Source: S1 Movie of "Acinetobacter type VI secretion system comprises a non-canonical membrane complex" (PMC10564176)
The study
The authors examine the composition, location and assembly of the T6SS membrane complex, the part of this toxin-injecting machine that sits in the cell envelope, in Acinetobacter baumannii ATCC 17978. This species lacks TssJ, the lipoprotein that anchors the complex to the outer membrane in other bacteria. They use gene deletions, protein interaction tests, sequence analysis and live fluorescence microscopy.

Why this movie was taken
It is part of the description of where TssM, a core membrane complex protein, sits in the cell and how it behaves over time. The cells make TssM fused to sfGFP from the chromosome; no deletion mutant is named for this movie. Living cells on an agarose pad were filmed by TIRF microscopy, which lights only a thin layer near the coverslip. Left: the sfGFP fluorescence. Right: the same images after an FFT band-pass filter (1 to 5 pixels), which brings out small details. One frame every 10 s, clock printed in seconds, 0 to 600 s; playback 200 times faster. No scale bar.

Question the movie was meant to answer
How is the TssM-sfGFP signal distributed in the cells, and what does it do over about 10 min?

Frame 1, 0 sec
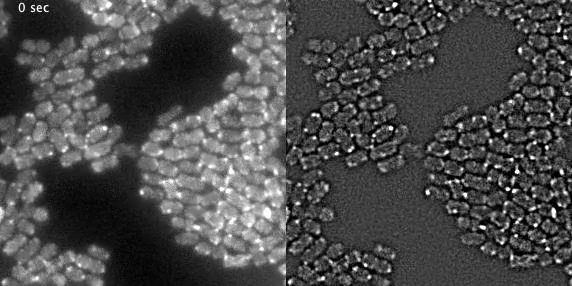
These *Acinetobacter baumannii* cells, short rods packed side by side in patches, carry a type VI secretion system, a contractile machine that injects toxins into neighbouring bacteria. In T6SSs studied elsewhere, TssM spans the inner membrane and reaches through the periplasm. With TssL and the outer-membrane lipoprotein TssJ, it forms the envelope complex on which the baseplate docks. A sheath then assembles around an Hcp tube and contracts, driving the tube and its tip out through that complex. *A. baumannii* lacks TssJ, so the movie asks whether TssM still gathers at discrete sites, and whether those sites persist.

At this first time point TssM-sfGFP is in two states. Nearly every cell has a dim, fairly even signal, which probably includes unassembled TssM spread through the membrane, though autofluorescence may contribute. Many cells also have one or a few bright foci, mostly at the cell periphery, often near poles or where neighbours touch. They probably mark clusters of TssM, perhaps assembled complexes, but one frame cannot separate these from aggregates or say whether they are active. In crowded areas, a focus between touching cells cannot always be assigned to one of them. The filtered view sharpens the foci but also exaggerates cell outlines, so those rims alone do not prove membrane enrichment.

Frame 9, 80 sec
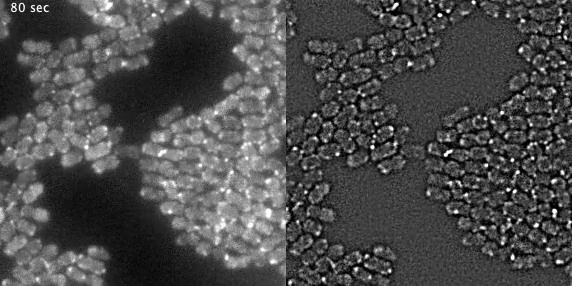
TssM-sfGFP now shows two kinds of behaviour: some clusters hold their place while others change within tens of seconds. Several foci stay at the same site on the same cell through these 80 s, including the large bright one deep in the big patch and a polar one at its outer edge, which is dimmer by 80 s. Such persistence suggests clusters held in the envelope rather than freely diffusing TssM, despite the absence of TssJ, although stable aggregates would also stay put.

Near the patch's tip, a modest focus already present at 0 s strengthens, by more than half relative to the average cell signal, and by 80 s it is a short, bright streak. TssM may be gathering at an existing site, or a cluster may be lying beside a second one. The streak is not direct evidence of a sheath, because only TssM is labelled. Many fainter foci flicker, and small focus shifts in TIRF could cause that. The diffuse TssM pool remains, so most signal is not drawn into foci.

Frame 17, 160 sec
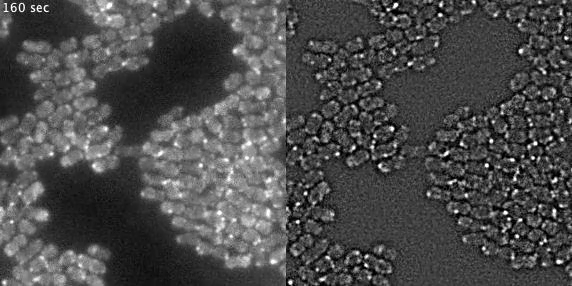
TssM clusters mostly hold their sites over this interval, which supports a population confined in the envelope. The large focus deep in the patch keeps its place, somewhat dimmer by the end, and a short row of foci along a boundary between neighbouring cells stays recognisable throughout. Diffusion of free membrane protein would erase such spots within seconds, so TssM is probably held in large assemblies, though aggregates still fit.

The streak near the tip also stays where it was, long and bright near 90 to 110 s and shorter, but still clear, at 160 s. Its centre hardly moves while its length changes, which argues against a cluster passing through; adjacent clusters changing in brightness, or small tilts of the cell, could alter the outline. A little deeper in the patch, a focus that was already faintly visible at 80 s brightens modestly and stands out at 150 and 160 s, so TssM there may be joining an existing site. The diffuse pool persists, and the cells neither rearrange nor grow noticeably.

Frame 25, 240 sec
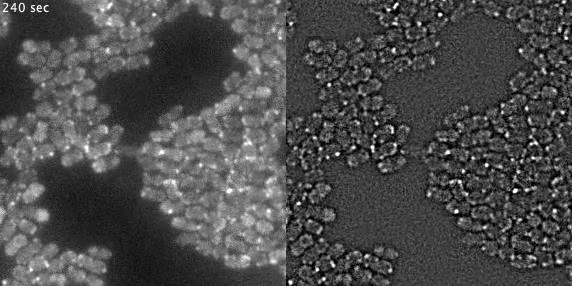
TssM keeps most of its bright sites while their strength varies. The cluster near the tip stays at its place throughout, compact at 180 to 190 s, a longer streak at 210 to 220 s and smaller at 230 s, so its outline changes without the site being lost. In the middle of the large patch a compact focus also keeps its position, weak at 170 s and clear afterwards. Both fit clusters anchored in the envelope without TssJ, though inert aggregates would also fit.

The lowest member of the row of foci deeper in the patch, visible since the start, brightens from about 170 s, looks elongated near 210 s, and is among the brightest foci by 240 s, roughly half as strong again relative to the cell signal. The tip cluster does not follow it, so a uniform focus shift does not explain the gain; TssM is probably being recruited to an existing site, or small clusters are merging.

Other sites weaken. Lower in the patch, a bright focus flickers, is back at 210 s and is essentially gone by 240 s, while the irregular cluster below it dims, perhaps through dispersal or movement out of the TIRF layer. Without a sheath marker, neither gain nor loss can be tied to firing. The diffuse TssM pool remains.

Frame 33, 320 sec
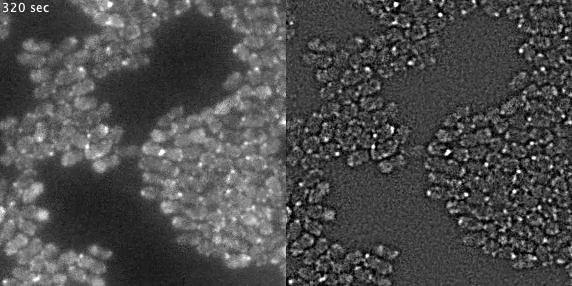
TssM stays clustered near the tip of the large patch, at the same site that has carried a focus or streak since the start. The cluster stretches into a short streak by 270 to 290 s, then looks more compact but still bright at 320 s, with its centre nearly fixed. Its signal relative to the average cell rises only modestly, partly because the cell signal around it is falling, probably through bleaching, so little new TssM need have arrived. A set of adjacent clusters in the envelope, or an inert aggregate, fits better than a structure assembled afresh.

Elsewhere, two compact foci inside the patch, the upper and lower ends of the row, keep their positions, the lower one dimmer by 320 s, again suggesting envelope-held clusters or inert aggregates. The irregular cluster lower in the patch flickers between a few spots and a weak smear, and the focus beside it stands out at 250, 310 and 320 s but less between. Such recurrence at fixed places suggests that TssM stays while its visibility in the TIRF layer varies. Neither recovery nor persistence shows secretion activity.

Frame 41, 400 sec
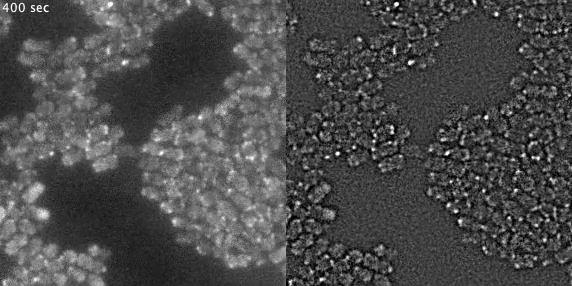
TssM holds its cluster near the tip of the large patch through the whole interval. The cluster stays bright at the same place on its cell, compact or as a short streak, through 390 s; at 400 s it is smaller and about a quarter weaker, yet still one of the more distinct foci. Similar one-frame dips have occurred at this site before, as at 230 s, without its being lost, so a small tilt of the cell explains the change more simply than disassembly.

The two ends of the row inside the patch vary independently. The upper one is strong to about 370 s and weaker by 400 s; the lower one dims at 360 s but is visible again from 370 s, so fading need not mean the cluster was dismantled. Meanwhile a focus strengthens at the patch's upper edge from about 360 s and is prominent at 400 s, perhaps newly gathered TssM, although a spot was seen at this place in the first 30 s. Because sites gain and lose signal out of step, a uniform focus change cannot explain everything. The diffuse pool persists.

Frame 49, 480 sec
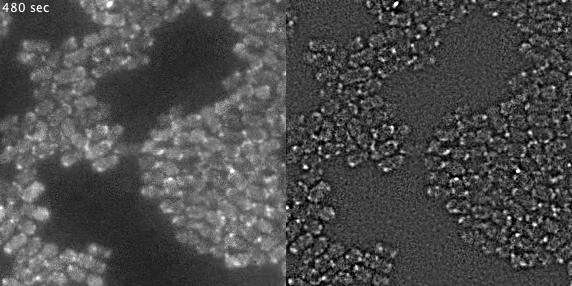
TssM at the cluster near the tip of the large patch regains its strength at once: the slightly smaller, weaker spot of 400 s is bright again at 410 s, stays strong through 470 s, and weakens modestly at 480 s. A dip and recovery within 10 s at a site that never disappeared fits a brief tilt or focus change better than dismantling and rebuilding.

The row inside the patch shows the same kind of flicker. At 410 s the upper focus is accompanied by bright signal just below it, where the middle of the row was visible in the first minutes, so this is more likely an old site showing again than a cluster spreading or merging. By 430 s only the compact upper focus is prominent, still bright at 480 s. The lower focus is clear at 440 s, a short smear to about 470 s, and faint at 480 s, while the upper-edge focus dims from about 420 s. Individual sites thus differ in persistence, none of this is evidence of firing, and the diffuse pool remains.

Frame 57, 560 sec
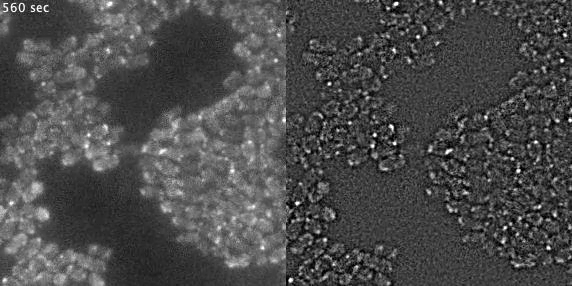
TssM keeps its cluster near the tip of the large patch through the whole interval: it brightens again by 490 s and remains a short, strong streak at 560 s. Its unbroken presence favours an assembly, or an inert aggregate, held in the envelope.

A short way below that cluster, TssM along one cell edge changes its outline from frame to frame. The signal is compact at 480 s, curved along the edge at 490 s, resolved into two spots by 510 s and weak at 520 s; one spot is plain again at 530 to 540 s, and little stands out at 560 s. Paired spots and an arc were seen on this same edge earlier, as at 140 and 240 s, so this is probably a pair of fixed clusters whose visibility varies rather than one cluster spreading and coming apart. The streak nearby stays bright meanwhile, so a field-wide focus change does not explain the flicker, though local tilt or changing TssM content could.

The upper focus inside the patch loses its compact form at 530 s but is back at its site at 550 and 560 s, so it was probably obscured rather than rebuilt. None of this reports firing, and the diffuse pool persists.

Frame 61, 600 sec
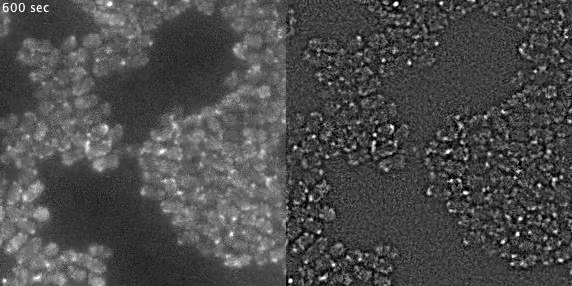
TssM remains clustered at the site near the tip of the large patch, alternating between a compact spot and a short streak and still distinct at 600 s. This site has been occupied in every frame of the ten minutes, its centre wandering by much less than a cell width, which is strong evidence for a confined cluster, though an inert aggregate would also last. The upper focus inside the patch holds through 590 s and is weak at 600 s; given its earlier returns, that need not mean disassembly.

In the neighbouring patch facing the tip, TssM lies along the side of two adjoining cells as separate spots or a short line, bright at 600 s, with a curved signal at a cell pole nearby. Spots have marked these same places since 0 s, so fixed, closely spaced envelope clusters varying in visibility probably explain the line better than new growth.

Over ten minutes, TssM thus forms discrete peripheral clusters above a persistent diffuse pool, despite the absence of TssJ. About half of the clearest foci present at the start still have a focus at the same place at the end, where chance would give a few per cent, and many others flicker at recurring sites. Whether the clusters are functional complexes remains untested here.

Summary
In T6SSs studied elsewhere, TssM helps form the envelope complex on which the baseplate docks and from which a contractile sheath fires a toxin-tipped tube. *A. baumannii* lacks TssJ, the usual outer-membrane anchor, yet its TssM-sfGFP forms discrete foci, mostly peripheral, above a diffuse cellular signal throughout 0 to 600 s. Most clear foci mark fixed sites. A cluster near the tip of the large patch is present in every frame, strengthening over the first 90 s and then alternating between spot and short streak; its dips, as at 230 and 400 s, are partial and brief. About half of the clearest foci at 0 s still have a focus in the same place at 600 s, against a few per cent by chance. On top of this, signal varies: one site in a row deep in the patch strengthens from 170 to 240 s and later fades, one at the upper edge strengthens from 360 to 410 s, and many flicker from frame to frame at recurring places. Neighbouring foci change out of step, so field-wide focus change cannot explain everything. The cell signal above background falls by roughly 40% as displayed and grows noisier, probably through bleaching, so late losses need caution.

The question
The movie answers much of it. For distribution, the answer is fairly clear: TssM-sfGFP is diffuse with one or a few foci in many cells, mostly at the periphery, as at 0, 160 and 320 s. Over ten minutes the clearer foci are largely static and long-lived, best shown by the tip cluster (0 to 600 s), while weaker ones fade and return at the same places. This resembles enteroaggregative *E. coli*, where TssM forms discrete foci and baseplate foci attached to the membrane complex are static (PMC4604203). True turnover rates remain uncertain because TIRF depth, cell tilt, noise and bleaching also alter signal at 10 s sampling. The movie cannot separate functional complexes from aggregates, show firing, or prove that lacking TssJ changes TssM's behaviour.

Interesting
1. Many TssM clusters dim and return at the same site, as in the row deep in the patch and along one cell edge below the tip cluster (140, 240 and 490 s). This could mean anchored clusters vary in visibility within the TIRF layer; I am moderately confident. Faster imaging with a second, uniform membrane marker would separate tilt from changes in TssM content.

2. Adjoining cells in the patch facing the tip have TssM at the same places along their side from 0 to 600 s, as spots or short lines. They may hold several envelope clusters, or simply overproduce or mislocalise TssM; confidence is low. Super-resolution imaging with a membrane dye, and single-cell measurement of TssM level, would help.

3. Many foci lie where cells touch. Contact might favour assembly, but crowding makes touching edges common, so confidence is low. Comparing focus positions in isolated and crowded cells against random placement would test this; adding a labelled sheath protein would show which sites support sheath assembly.

